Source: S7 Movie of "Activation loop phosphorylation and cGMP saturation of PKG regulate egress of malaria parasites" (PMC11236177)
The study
PKG is the only known cGMP sensor of Plasmodium falciparum. The authors replace its phosphorylated residues one by one or together in blood-stage parasites grown in human red blood cells, and test what each does in kinase function and parasite growth. Rapamycin (RAP) triggers DiCre recombination, which swaps normal PKG for a mutant form fused to eGFP.

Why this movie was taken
It tests T695, a threonine in the activation loop, changed to glutamate (T695E) as a putative mimic of constant phosphorylation. Mature schizonts treated with DMSO (control, normal PKG, no eGFP; seen in DIC only) and with RAP (PKG_T695E-eGFP, green) appear together in one field. Grey is DIC; green is eGFP fused to the mutant PKG. By the methods, DIC images were taken every 10 s for 30 min and fluorescence every 2 min; the small clock at top left is hard to read, so the exact span of this file is unsure. Scale bar 10 µm.

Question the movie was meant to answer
Do control and T695E mutant schizonts behave alike or differently with respect to egress from the red blood cell during filming?

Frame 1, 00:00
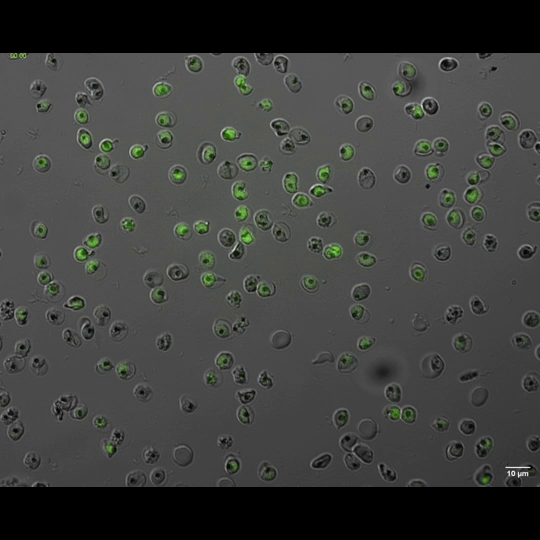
Each infected red blood cell here holds a schizont, a parasite that has divided into a packet of daughter merozoites inside a parasitophorous vacuole within the host cell. The dark spot in most cells is hemozoin, the crystallised waste of digested haemoglobin, and marks the residual digestive vacuole. In other work, rising cGMP activates PKG, which triggers calcium release and discharge of the protease SUB1. The vacuole membrane then breaks, the red cell membrane ruptures minutes later, and merozoites scatter to invade new cells. Blocking PKG stops this sequence before the vacuole opens.

The experiment asks whether PKG with glutamate at T695 can still drive it. A negative charge might imitate activation-loop phosphate, but glutamate is often a poor substitute. The eGFP signal fills many parasites around the hemozoin, so the mutant kinase is made; that says nothing about its activity. Unlabelled schizonts beside them are mostly controls carrying normal PKG.

Most schizonts of both kinds are still enclosed, many with the host cell outline visible around a compact parasite. Some, mainly unlabelled but a few eGFP-positive, are knobbly clusters with merozoites standing out individually, probably close to egress or already ruptured without dispersing. A single frame cannot separate these. The few smooth, empty discs are probably uninfected cells or ghosts.

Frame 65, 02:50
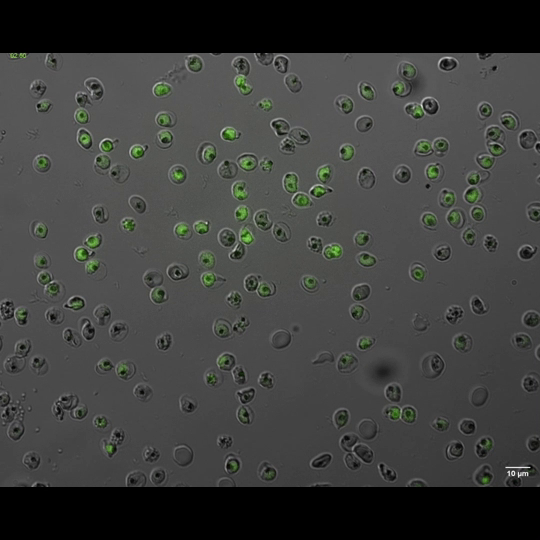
One unlabelled schizont completes egress at the lower left edge of the culture. About a minute in, its packet breaks open abruptly, and small round merozoites that were inside now lie loose around the remnant and its neighbours, a few having spread farther away. The lack of eGFP makes it most likely a control parasite whose normal PKG had already triggered SUB1 discharge and vacuole rupture, although neither step is visible here. The sudden burst fits failure of a red cell membrane already weakened by proteases, with slower spreading afterwards.

This cell was one of the knobbly ones at the start, so in its case that look did precede egress. Other knobbly clusters, unlabelled and eGFP-positive, have not dispersed and could be waiting or stalled.

No eGFP-positive schizont visibly ruptures, and the mutant kinase stays confined to intact-looking parasites. That is what inactive PKG_T695E would produce, but a single control event in under three minutes cannot yet separate a block from a delay.

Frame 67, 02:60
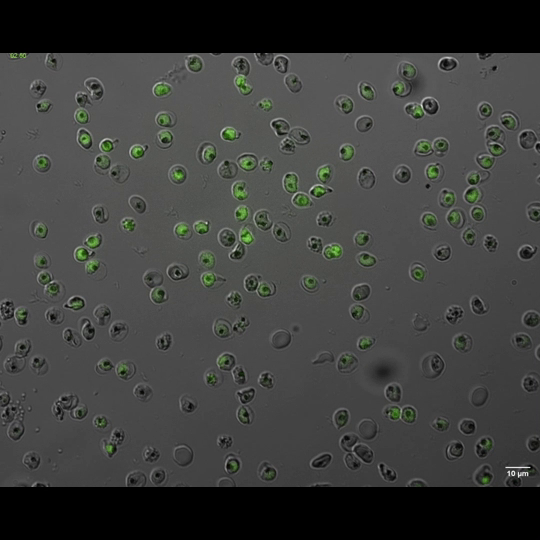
The culture shows no advance toward egress because essentially no biological time has passed: this is the same ten-second exposure as in the last note. The released merozoites at the lower left culture edge, the closed eGFP-positive PKG_T695E schizonts and the unlabelled, mostly control schizonts are all exactly where they were.

This lack of change therefore says nothing about either genotype, nor about whether merozoite dispersal has slowed. The knobbly clusters, unlabelled and eGFP-positive alike, are still unresolved between nearly ready and stalled. A block in the mutant would show only as continued enclosure while more controls burst.

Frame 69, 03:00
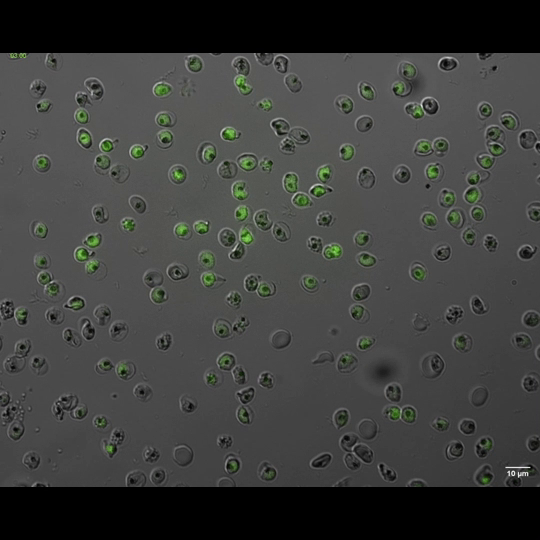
Neither population visibly moves closer to egress over these few seconds. The eGFP-positive PKG_T695E schizonts I can follow remain closed around their hemozoin, and the unlabelled, mostly control schizonts hold their enclosed or knobbly forms. A faint rosette of loose material now lies beside an eGFP-positive schizont near the top of the culture, but that schizont is still intact and no neighbour has disappeared. It is therefore probably drifting remnant rather than a new burst.

The merozoites from the earlier control egress remain scattered around their remnant, consistent with dispersal being driven mostly by the initial rupture. None is visibly entering a red cell.

The steady eGFP adds little, because fluorescence was recorded less often than DIC; the unbroken cell outlines are the better evidence that the mutants remain enclosed. With still only one rupture seen, the genotypes cannot yet be separated.

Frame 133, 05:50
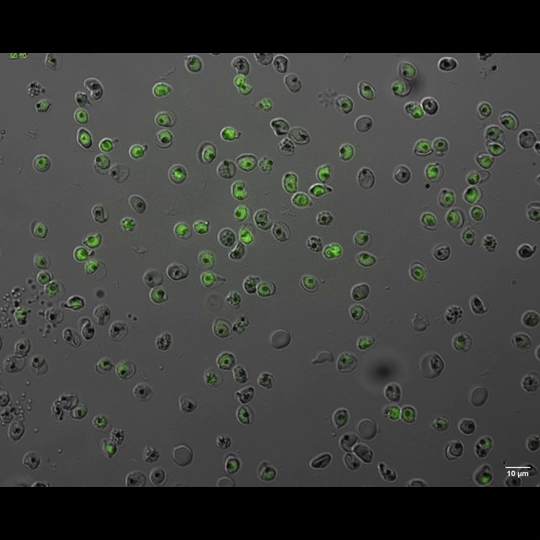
A second unlabelled schizont, probably a control with working PKG, completes egress at the left edge of the culture. Its knobbly packet opens about midway through the interval, and over the next minute or so its merozoites spread several cell widths, settling around neighbouring schizonts. The packet's abrupt loosening followed by slower scattering matches the first egress and fits failure of a protease-weakened host membrane.

Another unlabelled schizont, near the upper left corner, turns from a smooth-edged cell into a tight cluster of distinct merozoites. Its host membrane has probably collapsed around them or ruptured without dispersal, but DIC cannot tell which.

The eGFP-positive schizont touching the burst packet stays intact, and no other PKG_T695E parasite visibly ruptures. Adjacent cells share the same medium, so the difference probably lies within the parasites. The tally now leans toward impaired egress in the mutant, though delay remains possible. The loose rosette has drifted across the top of the culture, supporting its reading as remnant.

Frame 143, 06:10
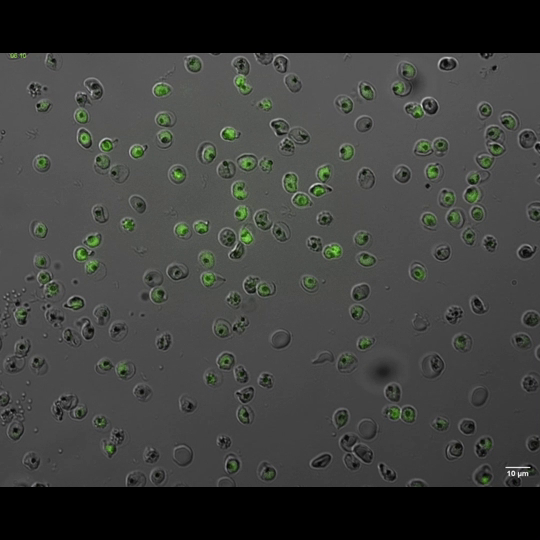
Merozoites from the second burst drift over and against neighbouring infected cells. One unlabelled schizont beside the burst, probably a control, changes from round to lobed as several of them come to lie along its edge. Its hemozoin stays in place and no merozoites pour out. The lobes are probably the attached merozoites and the dents they make, since in other work merozoites strongly deform the red cells they contact (PMC5333951). This is therefore not evidence that its host membrane is weakening.

The other merozoites from that burst stay mostly near the remnant, though several have shifted or left focus. No invasion is visible.

The eGFP-positive PKG_T695E schizonts, including those touching the released merozoites, keep their outlines and their eGFP. The tally is unchanged, still favouring impaired egress in the mutant without excluding delay. The loose rosette near the top has drifted on past one mutant and now lies beside the next, and both mutants are whole, so it is drifting material rather than mutant egress.

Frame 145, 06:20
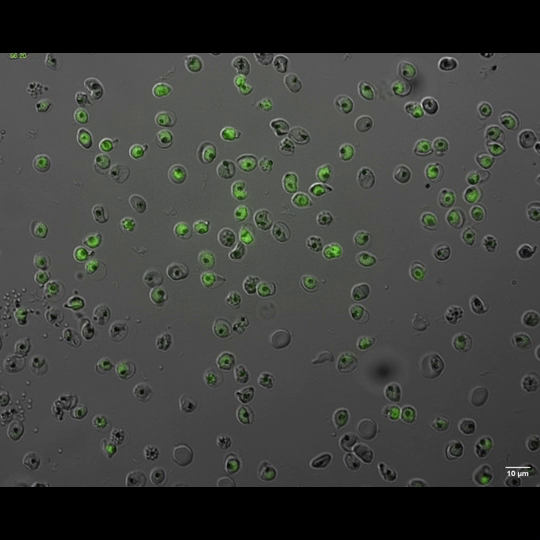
An unlabelled schizont near the lower left of the culture, probably a control with working PKG, now appears to enter the last stage of egress. Within about 10 seconds its irregular, knobbly packet becomes a rounder rosette of distinct merozoites arranged around the dark hemozoin. In other work a sudden rise in how clearly merozoites can be seen marks rupture of the vacuole membrane (PMC8167364), so these have probably been freed from tight packing. They have not scattered, though, so the red cell membrane still holds them. The schizont near the upper left corner took a similar form earlier and also remains undispersed.

The schizont beside the second burst still releases nothing, and its outline is already smoother as the merozoites lying against it shift. That fits contact rather than a step toward egress. No merozoite visibly invades.

No eGFP-positive PKG_T695E schizont makes a comparable abrupt change. This adds modest support for impaired egress in the mutant, but 10 seconds cannot exclude delay.

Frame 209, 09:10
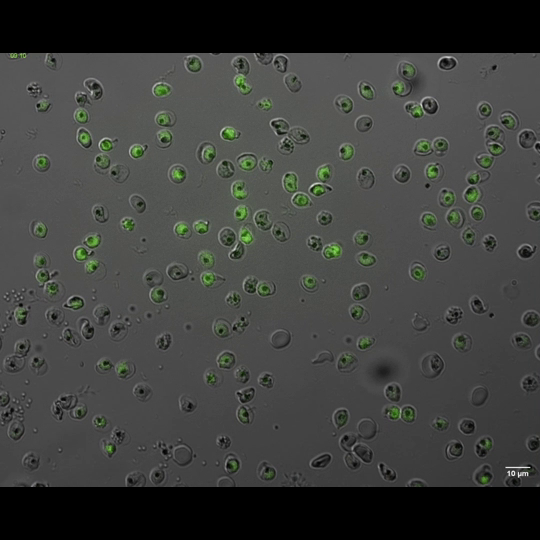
A third unlabelled schizont, probably a control with working PKG, completes egress near the lower left of the culture. It is the rosette that had just loosened at the last note. About 40 seconds later its merozoites burst out beside an empty-looking red cell, leaving dark hemozoin among a few that stay behind, and over the next half minute or so the rest spread or leave focus. This supports reading that rosette as a very late stage, with merozoites already freed inside a weakened host membrane. The upper-left rosette still has not scattered, so the form does not always lead to prompt dispersal.

Two schizonts flanking a bright mutant near the top centre slowly round up. One is unlabelled; the other is an eGFP-positive knobbly packet that becomes rounder and more granular, with its hemozoin at the edge and its eGFP retained. Rounding of the vacuole is an early egress step in other work (PMC11731718), but DIC cannot tell whether either change is that step.

The schizont that looked lobed beside the second burst is nearly round again, as expected if merozoites had been pressing on it. No invasion is visible.

The eGFP-positive PKG_T695E schizonts release no merozoites. Three ruptures, all in unlabelled cells, strengthen the case that T695E PKG fails to drive egress on the normal schedule, though a longer delay is still possible.

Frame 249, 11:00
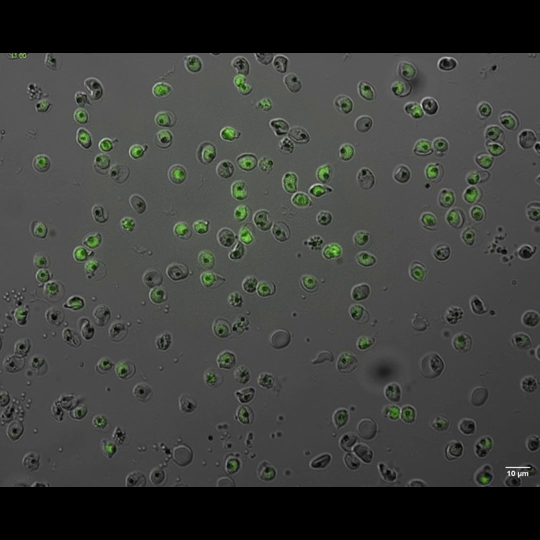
Two more unlabelled schizonts, probably controls with working PKG, complete egress, bringing the total to five. One lies near the bottom of the culture and the other toward the right edge. Both were compact, knobbly packets until late in the interval, then opened within the same 10 seconds. Their merozoites first lie together in a swarm and within another 20 seconds have spread apart, some leaving focus and leaving clumped remnants behind. The two cells are too far apart for one to have set off the other, so each probably reached rupture on its own schedule and the coincidence is chance.

A third unlabelled schizont, next to a bright mutant near the middle of the culture, loosens from an irregular packet into a rosette of separate merozoites, as one control did before bursting. This one has already held that form for about a minute, with one or two bodies at its edge, whereas the earlier rosette burst after about 40 seconds.

The many eGFP-positive PKG_T695E schizonts stay closed, including that neighbour. Five ruptures without one among them make chance a weaker explanation and favour T695E PKG failing to trigger egress on time. No invasion is visible.

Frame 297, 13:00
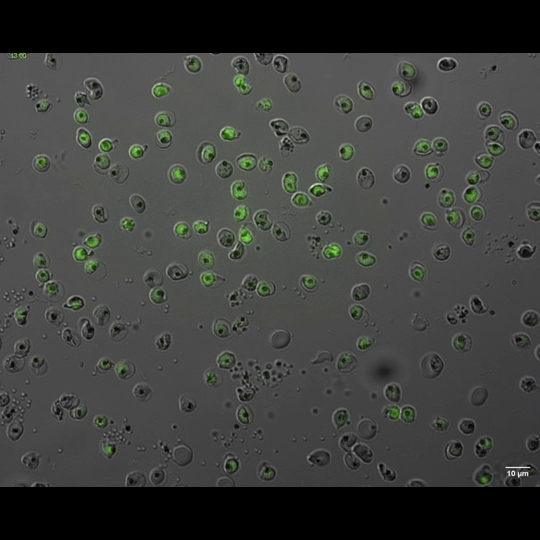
Egress accelerates among schizonts without clear eGFP, probably controls that matured together and whose working PKG had already started the protease cascade. Five more open, for about ten in all. The rosette beside the bright mutant near the middle scatters, as expected once its merozoites were loose. A packet below it opens and spreads over about 40 seconds. Another bursts beside a mutant at lower left, and two adjacent schizonts near the lower centre release a shared swarm 10 to 20 seconds apart. Their near-simultaneity may be chance or mechanical disturbance by the first burst. Merozoites with a hemozoin body also stream in at the left edge, so a further schizont has burst just outside the field. At the very end, a knobbly unlabelled cluster toward the right edge starts to come apart.

The lower-centre pair carry a faint signal no stronger than that of unlabelled schizonts elsewhere that stay closed, so it is probably background. The middle packet is somewhat brighter, though below nearly all the clear mutants, and could be a weak PKG_T695E-eGFP expresser.

The clearly eGFP-positive schizonts remain closed, even where merozoites burst against them. Shared medium and nearby ruptures evidently do not release them, pointing to an internal block or long delay in PKG-driven egress. No invasion is visible.

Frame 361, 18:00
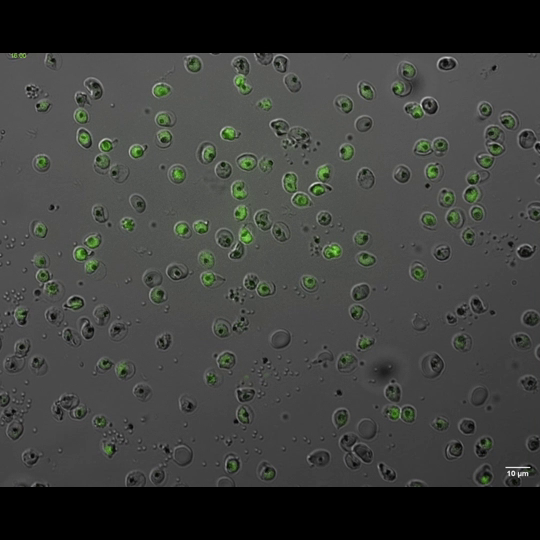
Egress slows after the earlier wave, as expected if most controls that were ready have already burst. One more unlabelled schizont, probably a control, clearly finishes: a rosette near the top centre, with an empty membrane bulge on one side, holds its form for most of the interval. The bulge then disappears, and within about 10 to 20 seconds the merozoites burst apart and spread over the neighbouring cells. The bulge is probably slack host membrane that had parted from the merozoites before it failed.

The knobbly cluster toward the right edge finishes coming apart, leaving two dark bodies and only a few free merozoites. This looks like incomplete or abnormal dispersal, so I leave it out of the clear tally of about eleven. The upper-left rosette still does not scatter.

The lower-centre swarm thins out. Two faint specks of signal stay at the rupture sites while the dark hemozoin drifts away, so the signal belongs to material left behind rather than to hemozoin.

The clearly eGFP-positive PKG_T695E schizonts remain closed and keep their shapes. Sixteen minutes of enclosure makes a short delay less likely and favours a block. No invasion is evident.

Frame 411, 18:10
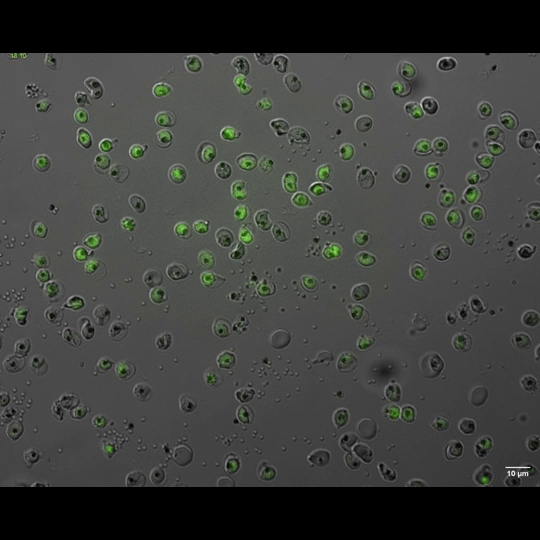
One more unlabelled schizont, probably a control with working PKG, completes egress near the middle of the culture, bringing the total to about twelve. It sits against an eGFP-positive mutant. It holds a rounded rosette of merozoites through the first half of the interval, then bursts abruptly, leaving dark hemozoin and a swarm around its neighbour that soon begins to thin. The rosette with merozoites already separate again comes just before rupture, consistent with the vacuole opening before a weakened host membrane fails.

The PKG_T695E schizont beside it keeps its eGFP and compact body, although released merozoites crowd its edge. That direct contact does not free it again points to a fault inside the mutant, upstream of membrane rupture. DIC cannot show whether the missing step is kinase activity, calcium release or SUB1 discharge.

Near the top centre, merozoites from the previous burst disperse and uncover an intact neighbour. No clearly eGFP-positive schizont ruptures, and no invasion is evident.

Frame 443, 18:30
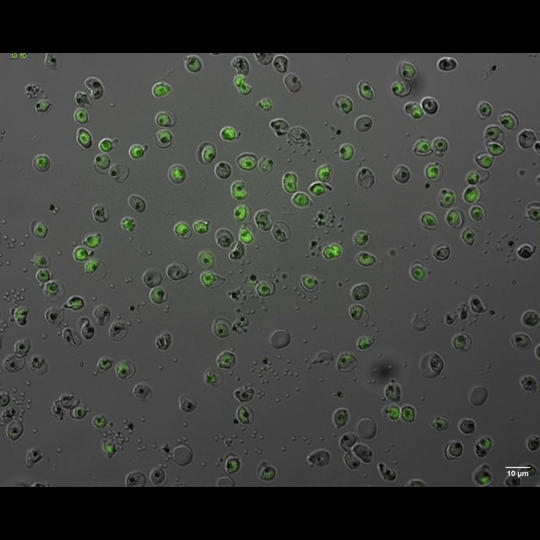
One more schizont without eGFP, probably a control with working PKG, completes egress near the middle of the culture, bringing the total to about thirteen. It stays a rounded, enclosed cell with central hemozoin for most of the interval, then bursts abruptly late on. Its merozoites now form a swarm around the hemozoin, with a few already thrown farther out. The sudden opening fits failure of a host membrane already weakened by the protease cascade, after which released membrane tension probably helps to push the merozoites apart. DIC does not show the earlier vacuole rupture.

Below it, the bright PKG_T695E schizont, whose unlabelled neighbour burst earlier, still keeps its compact body and eGFP. The mutant touched by the previous burst also stays closed while that swarm thins. A few knobbly, eGFP-positive clusters hold their form, so a knobbly look alone does not predict egress in mutants. Controls are therefore still rupturing singly while clearly eGFP-positive parasites do not, which further favours a block. No invasion is evident.

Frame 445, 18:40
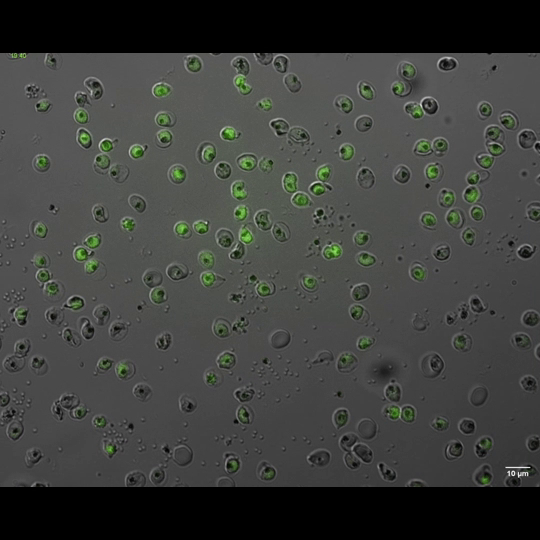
The merozoites from the latest control egress, near the middle of the culture, continue to disperse about half a minute after rupture. Over these ten seconds their swarm thins around the dark hemozoin, now plainly exposed, while others lie several micrometres out or have left focus; a group still clings to the remnant, so dispersal is not finished. In other work the red cell membrane curls and buckles as it opens, which favours merozoite dispersal (PMC11731718). That would suit a quick outward spread followed by slowing, and no intact host outline remains here, although DIC does not resolve the membrane itself. The hemozoin stays out of the merozoites because it is held in the residual body, which is not packaged into them.

No further schizont opens, so the total stays at about thirteen. The clearly eGFP-positive PKG_T695E schizonts, including the bright one just below this burst, hold their form and signal. Ten quiet seconds add little to the case for a block, and no invasion is evident.

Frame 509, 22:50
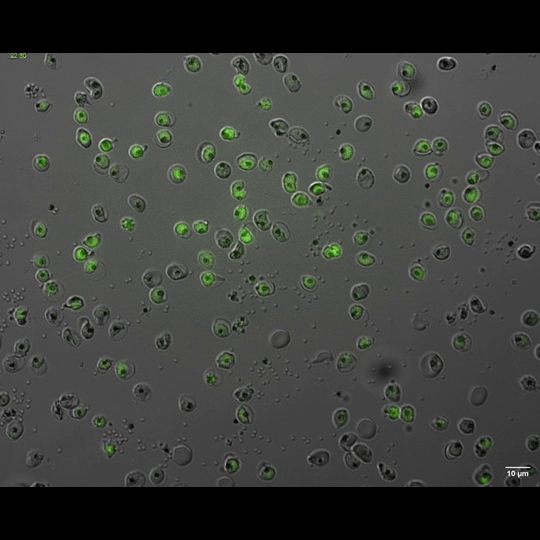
Egress pauses: I see no new schizont burst in these nearly three minutes, so the total stays at about thirteen. Most controls that were ready have probably ruptured, and the unlabelled schizonts still enclosed may be less mature or non-viable. One near the lower left corner changes outline from notched to smoother and rounder, but its merozoites become harder to make out rather than more distinct. It therefore does not resemble the rosettes that preceded control egress, and it may only be turning or shifting in focus. An unlabelled schizont near the top centre stays round and enclosed.

At the latest burst site near the middle, the merozoites thin out and the hemozoin drifts against a neighbouring mutant, which stays whole. A faint speck of signal remains at the rupture site, separate from the hemozoin. It may be residual parasite or membrane material with a little eGFP, or background, so my "without eGFP" call for that parasite is less certain.

The many clearly eGFP-positive PKG_T695E schizonts remain closed at about 22 and a half minutes, favouring a block over a short delay. The pause itself adds little, since controls are not bursting either. Merozoites still lie free with no visible invasion, probably partly because so few uninfected red cells are available.

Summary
In other work, rising cGMP activates PKG, which triggers calcium release and SUB1 discharge; the vacuole then opens and the red cell ruptures. At 00:00 nearly all schizonts were enclosed or packed as knobbly clusters, and PKG_T695E-eGFP filled roughly 60 to 70 of them. An unlabelled schizont, probably a control with working PKG, burst about a minute in, and a second at about 04:40. A third loosened into a rosette at 06:20 and burst about 40 seconds later. Egress peaked between 10:30 and 12:40, with seven ruptures, then slowed to single events at about 15:30, 17:10 and 19:10, for about thirteen clear ones in all. One more unlabelled cluster came apart incompletely from 12:50, and merozoites entering at 12:10 show a burst just outside the field. I saw none from 19:10 to 22:30, probably because the controls that were ready had burst. Rupture was abrupt: merozoites spread over tens of seconds and left hemozoin behind. Clearly eGFP-positive schizonts stayed closed throughout, even with released merozoites against them. Neither PKG activity, calcium, SUB1 nor vacuole opening was imaged directly, and no invasion was visible.

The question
They behave differently. About thirteen schizonts without clear eGFP ruptured, while no clearly eGFP-positive PKG_T695E schizont did by 22:30. Comparing 00:00 with 05:50, 09:10, 18:10 and 22:30 shows this: unlabelled packets become scattered merozoites beside mutants that keep their eGFP and stay enclosed. The eGFP tag is not the cause, because in the companion movie of the eGFP-tagged synthetic PKG an eGFP-positive schizont does burst and disperse. The movie answers the egress question clearly for this field and period. It shows that T695E does not support normal egress, so glutamate does not functionally replace the threonine here. It answers only partly why: a long delay, lost kinase activity or immature mutants cannot be excluded. Some unlabelled schizonts also stayed closed, and faint signal leaves one or two burst cells unassigned.

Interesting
1. Several controls formed rosettes before bursting, one about 40 seconds and another over a minute and a half ahead. Yet the upper-left one, formed within 10 seconds at 04:30, never scattered in the following 18 minutes. Merozoites can perhaps be freed from tight packing without the host membrane failing or dispersing; loss of SERA6 or its cofactor MSA180 has this effect in other work (PMC8167364). I am confident of the forms, not the cause. Vacuole and red cell membrane dyes, with the protease inhibitor E64 for comparison, would test this.

2. One eGFP-positive knobbly packet near the top centre rounded up and became granular over the first ten minutes or so without releasing merozoites, while the unlabelled schizont near it also rounded. If this is vacuole rounding, T695E may allow a first step and fail later, but tumbling or degeneration is possible and confidence is low. A fluorescent vacuole marker in the mutant would decide.

3. Faint specks stay at some rupture sites while the hemozoin drifts away (13:20–16:00 and 19:50–22:30). They are therefore not hemozoin itself, but could be background from residual material or eGFP from a weak expresser that ruptured, which would matter for the tally. Image DMSO-only schizonts with the same settings, and track eGFP and PKG excision in single parasites.

4. The companion T695A movie shows the same pattern, with eGFP-positive schizonts staying closed while unlabelled ones burst. Recombinant PKG with T695 changed to alanine or glutamine, however, kept normal cGMP-dependent activity (PMC6628679). The threonine may therefore matter inside the parasite for stability, substrate choice or timing rather than for catalysis itself. This is a guess; assaying PKG_T695E purified from these parasites would test it.

